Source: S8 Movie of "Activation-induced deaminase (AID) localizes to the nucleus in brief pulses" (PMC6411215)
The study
Activation-induced deaminase (AID) is a DNA-mutating enzyme that acts in the nucleus, but most of it is usually found in the cytoplasm. The authors film single living human cells expressing fluorescently tagged AID, wild type or mutant, to study how its localization is regulated over time.

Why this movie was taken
It is part of testing the role of nuclear export. The cells are HT1080 (human fibrosarcoma) transfectants, growing attached in asynchronous culture, with no drug treatment stated for this movie. They express AID F193A-mCherry, which carries a mutation in the nuclear export signal that blocks export by the CRM1 pathway. Red is the mCherry tag and so reports the AID mutant; there is no separate nuclear or cell-outline marker. Single panel, DeltaVision microscope, 37°C, 5% CO2. One frame every 10 min for 24 h (about 144 frames); no clock is printed. The scale bar label is small and appears to read 90 µm.

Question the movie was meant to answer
Where is the export-deficient AID signal in individual cells, and does its location or brightness change over time, including around cell division?

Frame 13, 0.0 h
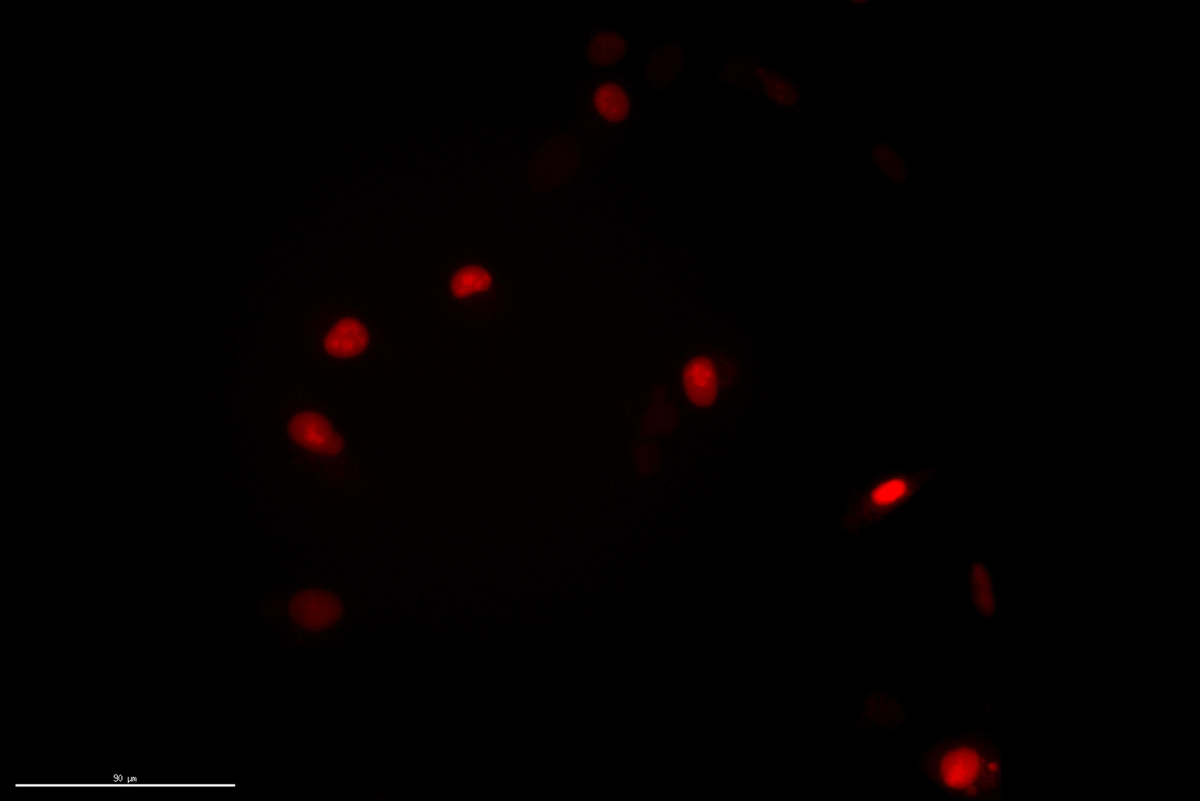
AID deaminates cytosine to uracil in DNA, which lets B cells diversify their antibody genes but endangers the rest of the genome, so cells limit how much of it reaches chromatin. From other work, AID is imported through nuclear pores, held back in the cytoplasm, exported by CRM1 through a signal at its C-terminus, and degraded faster in the nucleus than in the cytoplasm. F193A disables that export signal, leaving import, retention, turnover and the mixing of compartments at mitosis to set where AID-mCherry sits. The movie asks whether its location or level still changes over a day in cycling HT1080 cells.

At the start, these cells hold the mutant mostly in their nuclei: the signal fills smooth ovals roughly 15–20 µm long, which I take as nuclei from size and shape, as there is no nuclear marker. The brightest spindle-shaped cell shows only a weak cytoplasmic halo, as expected if import continues without return. Several nuclei have brighter internal patches, possibly nucleoli. One cell also carries bright bodies beside its nucleus, perhaps aggregates, vesicles or nuclear fragments. Nuclear levels differ widely between cells, which could reflect expression, cell-cycle stage or degradation; one frame cannot separate these. One very dim cell below the uppermost pair has no nuclear edge: AID fills a smooth body about 20–24 µm across, so it is probably already in mitosis.

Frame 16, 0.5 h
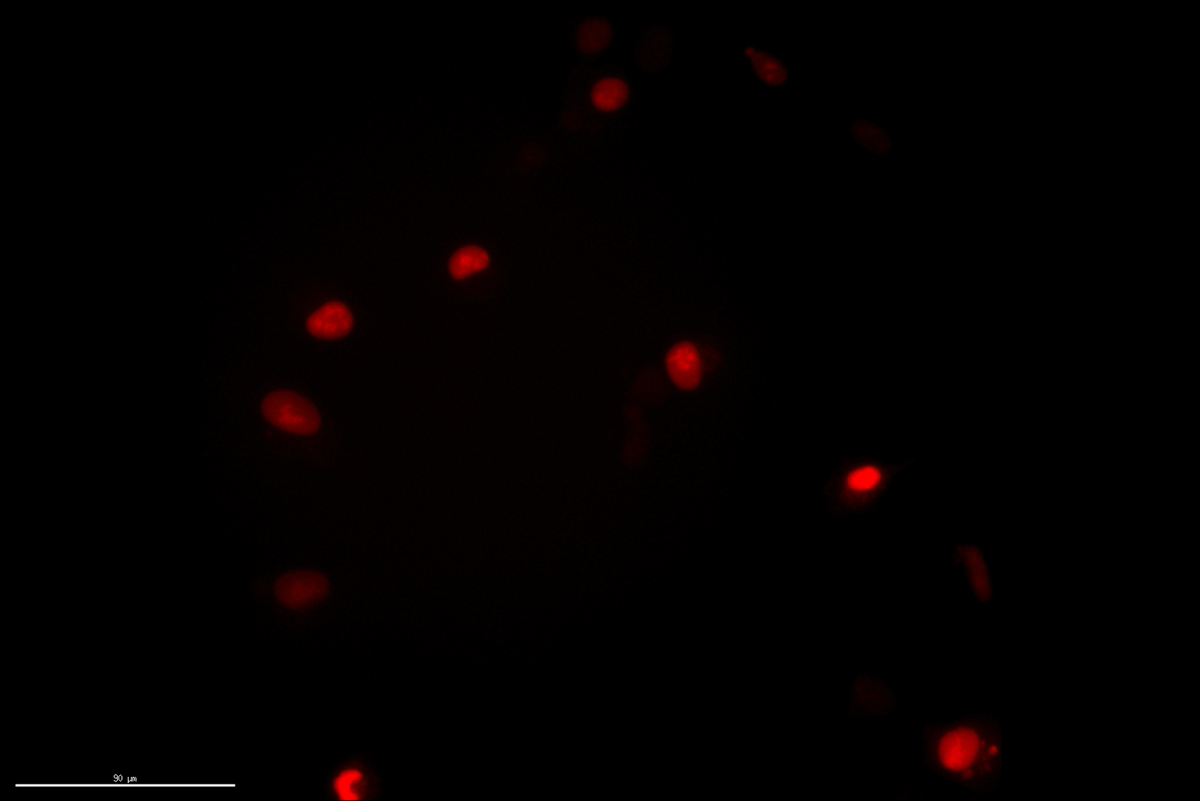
AID F193A-mCherry stays concentrated in the nuclei that were already bright, so blocked export still holds it there over half an hour, with no nuclear-to-cytoplasmic shift or clear loss. These cells move nearly together, which is mostly stage drift rather than migration. Their nuclei do deform: one lobed nucleus smooths into a larger, slightly dimmer oval, perhaps spreading similar protein over more area. The brightest cell draws in its thin cytoplasmic tail as its nucleus becomes rounder.

The very dim cell below the uppermost pair divides. AID fills one broad body without a nuclear edge until 0.2 h and two diffusely filled daughters lie apart by 0.4 h. By 0.5 h each daughter holds a small brighter spot inside a fainter haze, as expected if new nuclear envelopes have begun importing the AID that mixed through the cell. Mitosis therefore frees this mutant from the nucleus even though CRM1 cannot.

A strongly expressing cell enters at the edge with C-shaped signal around a dark notch, possibly an indented nucleus or AID excluded from an organelle or chromosomes.

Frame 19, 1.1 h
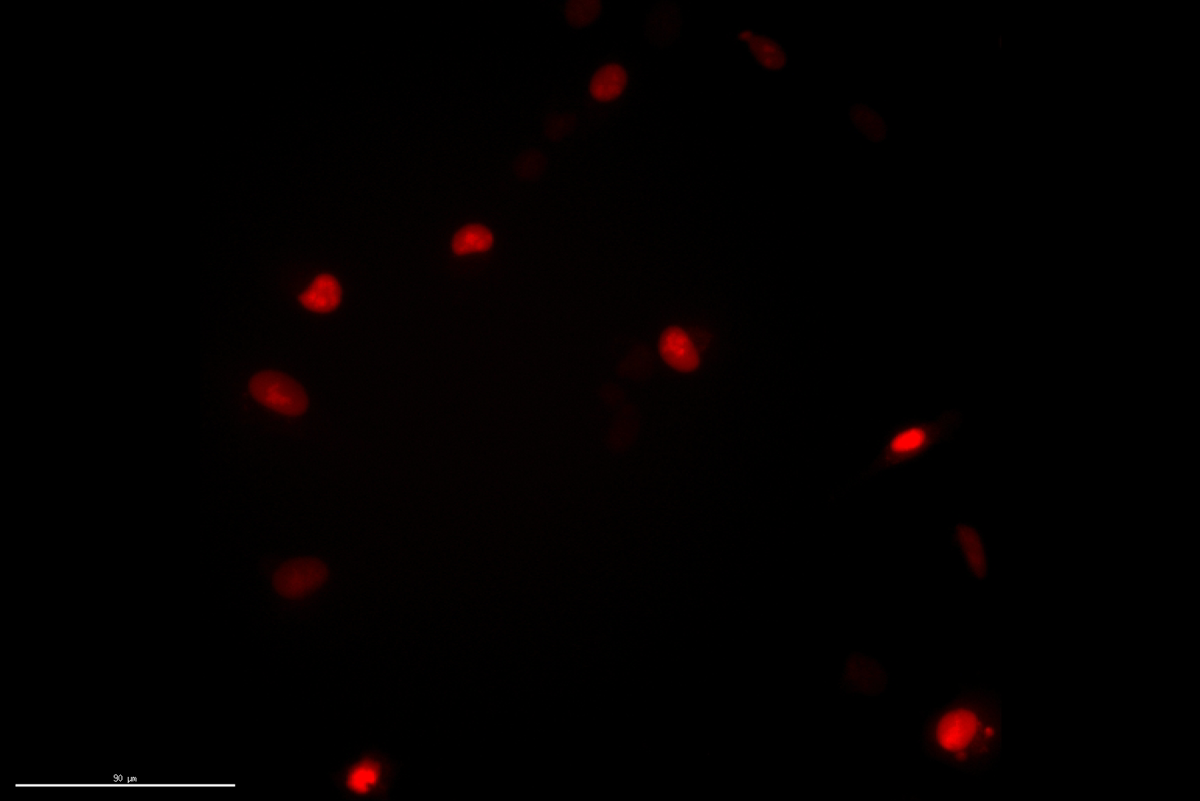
AID F193A-mCherry stays nuclear even in a cell that is actively migrating, so nuclear retention does not depend on the cell sitting still. The brightest cell crawls roughly 20 µm past its neighbours, stretching into a spindle with a thin process ahead and a tail behind. Faint AID fills both processes, which shows that a small cytoplasmic pool remains, probably newly made protein awaiting import.

The two dim daughters below the uppermost pair finish recapturing AID. By 0.7 h their haze has largely cleared and each holds a smooth, round nucleus about 11–14 µm wide, only some 20 minutes after the first spots appeared; by 1.1 h one of them is becoming lobed. Import without CRM1 return would concentrate the protein this quickly.

The strongly expressing cell near the edge changes from a C to a lobed shape within a faint halo. It shows no separating chromosome masses, which favours an indented nucleus over mitosis. The bodies beside the other bright nucleus keep their arrangement, so they are stable over this interval.

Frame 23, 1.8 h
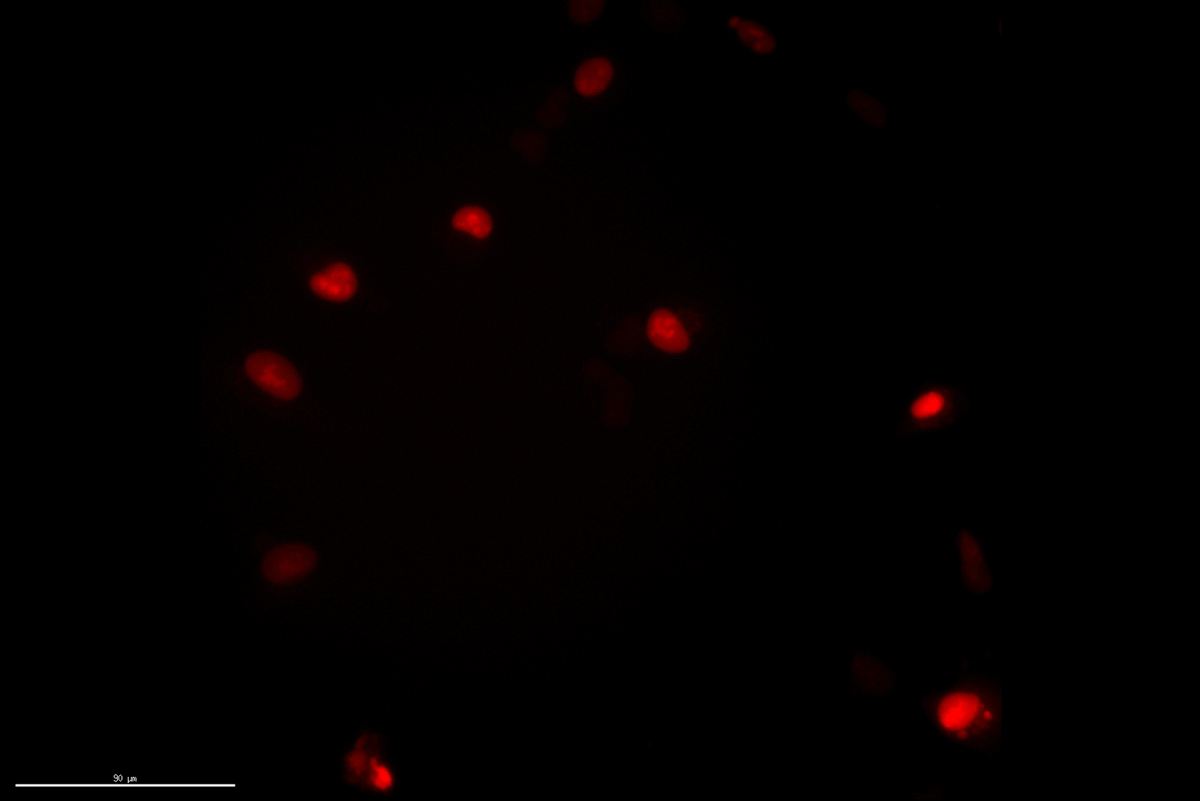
AID F193A-mCherry remains nuclear through a full stretch-and-release step of cell migration. The brightest cell advances about 12 µm relative to its neighbours, trailing a long, faintly AID-filled tail until 1.6 h. By 1.8 h the tail is gone and the cell is compact, probably because its rear adhesions let go and actomyosin pulled the process in. Its nucleus rounds slightly but keeps its AID.

The strongly expressing cell near the edge changes most: its compact signal opens by 1.5 h into a dim, gapped region beside a bright streak, which then shortens into a dense body. This could be a deformed or breaking nucleus, AID clumping in a stressed cell, or cytoplasm spreading around vacuoles. No matched daughters appear, so it still does not look like division.

The dim nucleus below the migrating cell bends, then partly straightens, and looks broader and fainter, consistent with flattening. The two dim daughter nuclei below the uppermost pair hold their AID at similar, steady levels; one grows a side lobe and the other becomes indented, so young nuclei reshape here without visibly spilling their contents.

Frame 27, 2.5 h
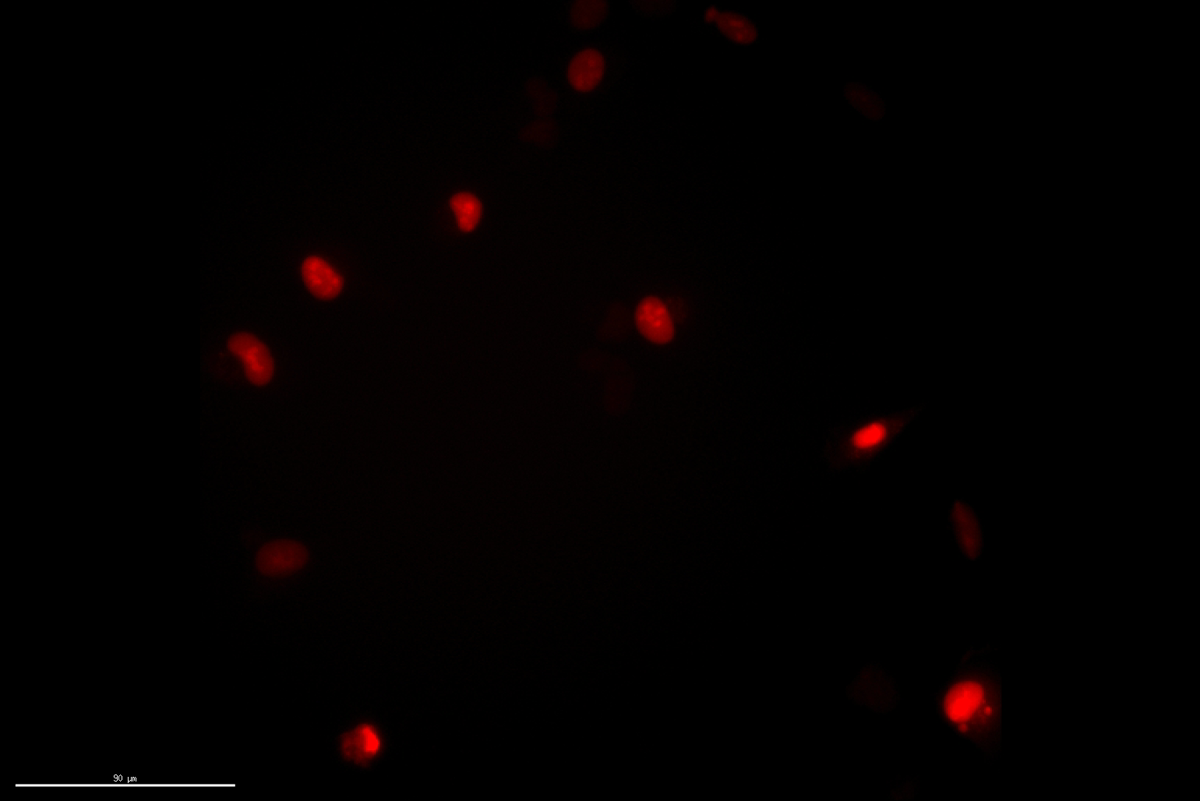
AID F193A-mCherry again stays nuclear while the brightest cell makes a new protrude-and-pull step. By 2.2 h this cell has extended a long process ahead, faintly filled with AID, and its nucleus then moves about 25 µm relative to its neighbours, mostly between 2.0 and 2.4 h. A thin tail remains behind at 2.5 h. Actin-driven protrusion followed by actomyosin pulling on the nucleus would fit this order.

Other nuclei are being reshaped without losing AID: one lobed nucleus smooths into an oval, while its neighbour becomes bean-shaped, probably as cytoskeletal forces shift.

The strongly expressing cell near the edge gathers its dim and dense parts into one compact body with AID concentrated along one side. Recompaction argues against steady fragmentation, but a stressed, vacuolated cell remains possible. The larger bodies beside the other bright nucleus persist, so they are not brief structures. The two dim daughter nuclei drift together until they nearly touch, both lobed but still matched in brightness, as expected if the sisters inherited similar amounts of AID.

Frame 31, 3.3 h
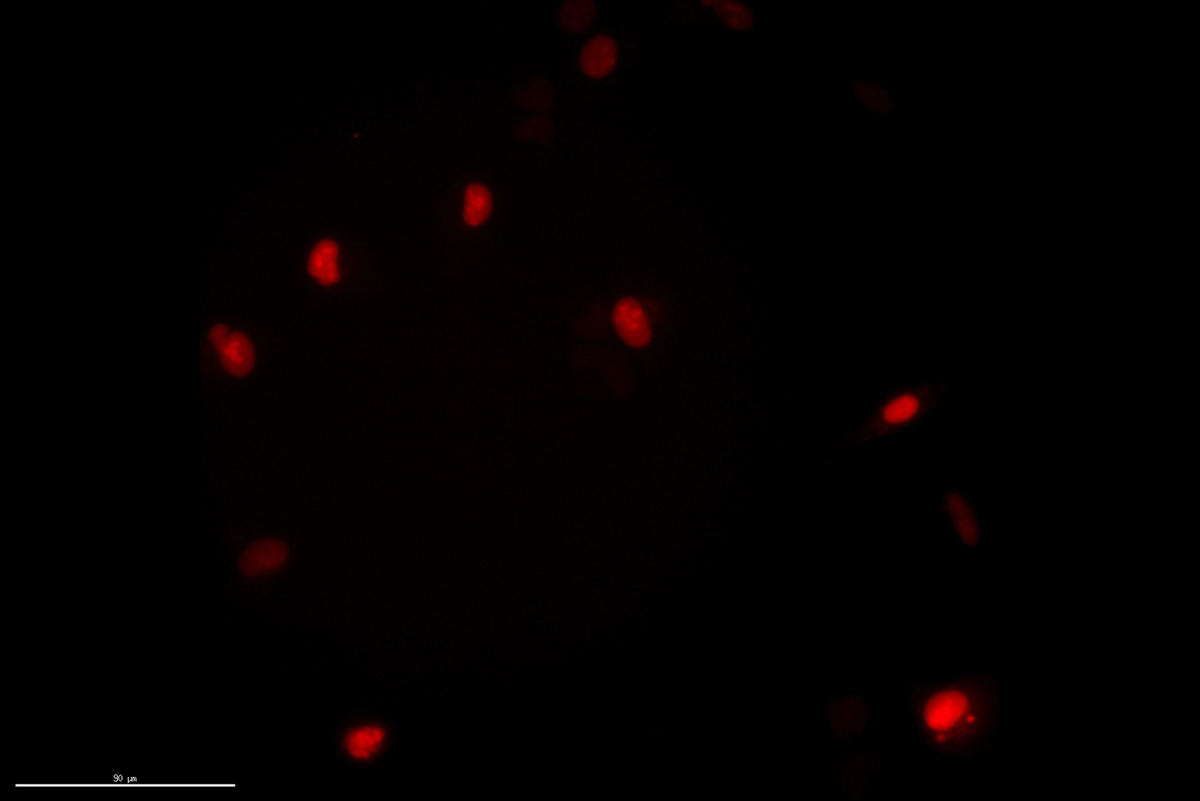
AID F193A-mCherry stays nuclear while several nuclei change shape, so the blocked-export distribution tolerates considerable deformation. The bean-shaped nucleus changes most: by 3.1 h a rounded lobe projects from one end, and it persists at 3.3 h. The lobe carries AID but no AID spills into the cytoplasm, so this looks like folding or herniation of a still-sealed envelope rather than rupture. Its neighbour becomes indented.

The migrating cell advances about 20 µm relative to nearby cells, stretching a faint tail by 3.1 h. Its nucleus becomes larger and slightly dimmer, probably by flattening, although some protein loss is possible.

In the strongly expressing cell near the lower edge, the one-sided dense AID evens out by 2.9 h into a compact, lobed body. This weakens my idea of fixed clumping. A folded nucleus that reopened would fit, and so would a contracted, rounded cell with AID throughout.

The other bright cell keeps its two round bodies beside the nucleus, with fine grains between them. Micronuclei could import and hold AID this way, but aggregates or lysosomes remain possible. I see no clear division.

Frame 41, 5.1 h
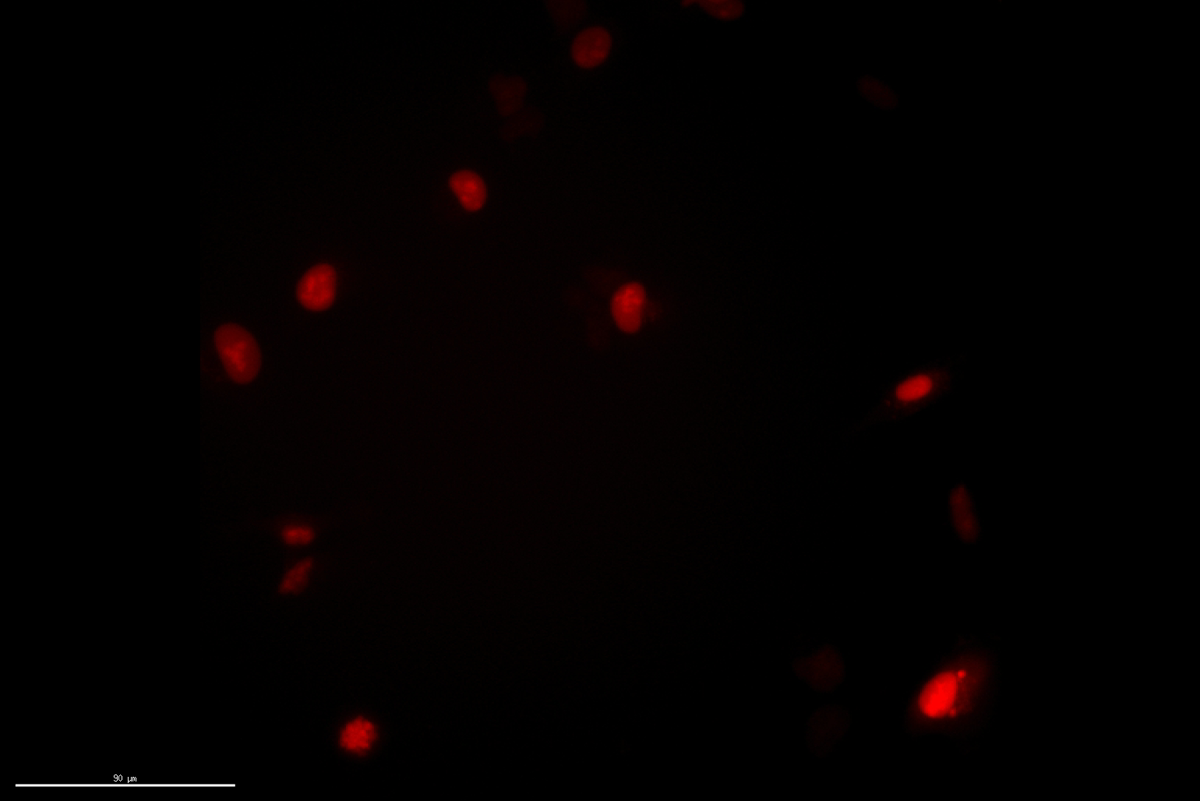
A clearly visible cell now divides, showing that F193A leaves nuclei when the envelope opens at mitosis, even with CRM1 export blocked. The dim oval nucleus above the lower-edge cell is still bounded at 3.6 h, and by 3.8 h AID fills a dimmer, rounded cell about 20 µm across, consistent with envelope breakdown and mixing through the cytoplasm. Two rounded daughters appear by 4.4 h, still diffuse. By 4.7 h AID gathers into brighter streaks inside them, and by 5.1 h into two compact bodies with little halo, probably re-formed nuclei importing AID within about 40 minutes. The rise in brightness fits concentration into small nuclei and need not mean new synthesis.

The upper of the two top cells may be starting the same cycle: its nucleus, partly out of view, is crisp at 4.9 h, but at 5.1 h its edge is gone and AID fills a broader, dimmer cell, as at envelope breakdown.

Elsewhere, the lobed nucleus takes its lobe back into a smooth oval by 4.5 h without AID spilling out, supporting reversible folding. The bodies beside the bright nucleus persist.

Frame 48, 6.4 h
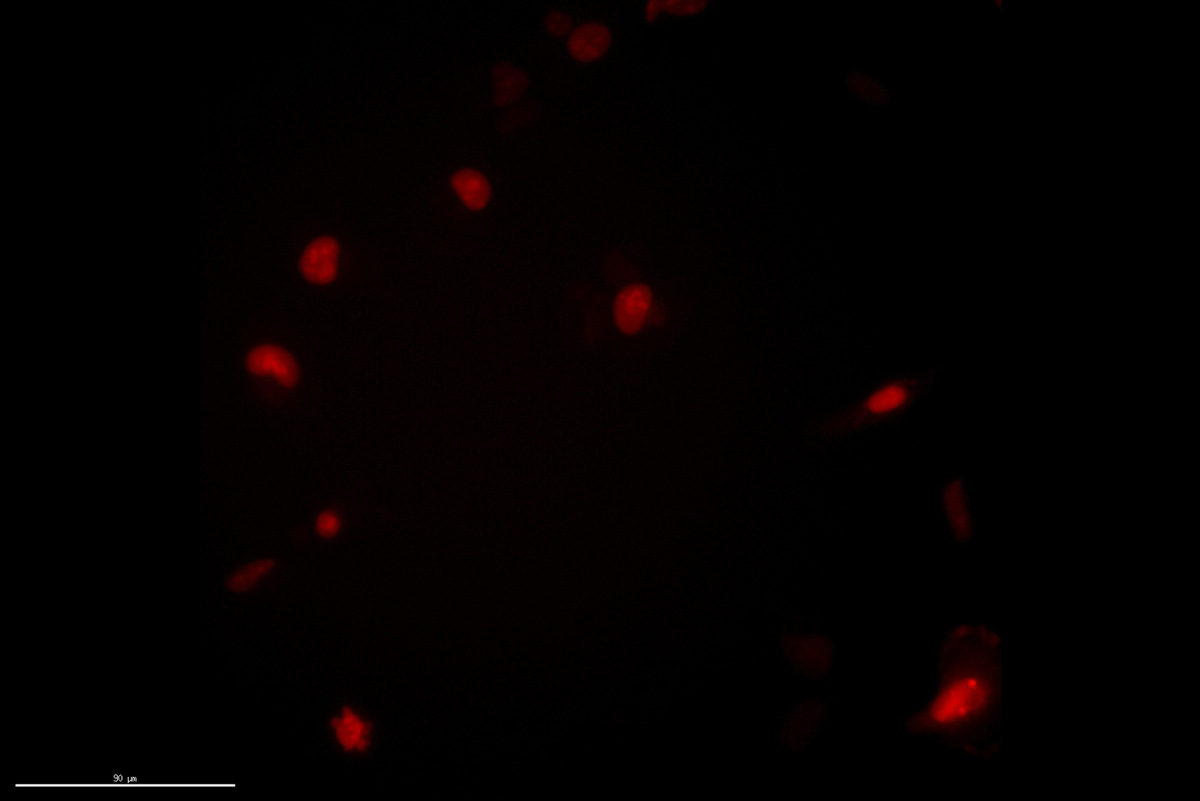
AID F193A-mCherry now leaves the nucleus of one cell without division. The bright cell with bodies beside its nucleus spreads a broad, AID-filled sheet, abruptly between 6.2 and 6.4 h, with bright patches along its margin, probably thick ruffles. In that step the nucleus dims and its share of the cell's AID falls from about two thirds to under half, while the cell's total hardly changes and its bodies stay sharp. That favours a leak through a brief envelope rupture over focus or flattening; spreading, not rounding up, argues against mitosis.

The upper of the two top cells probably divides. Its diffuse signal stretches out by 5.6–5.8 h, and a small, round nucleus gathers AID by 6.0–6.2 h; any sister lies beyond the field.

The two earlier daughters keep AID nuclear as they crawl apart to nearly 40 µm, one nucleus compact and brighter, its sister elongated and dimmer.

The lower-edge cell turns from knobby to star-shaped with AID throughout, and its points look like membrane blebs, which favours a contracted, stressed cell over a folded nucleus. The largest outer nucleus bends into a bean without AID dispersing.

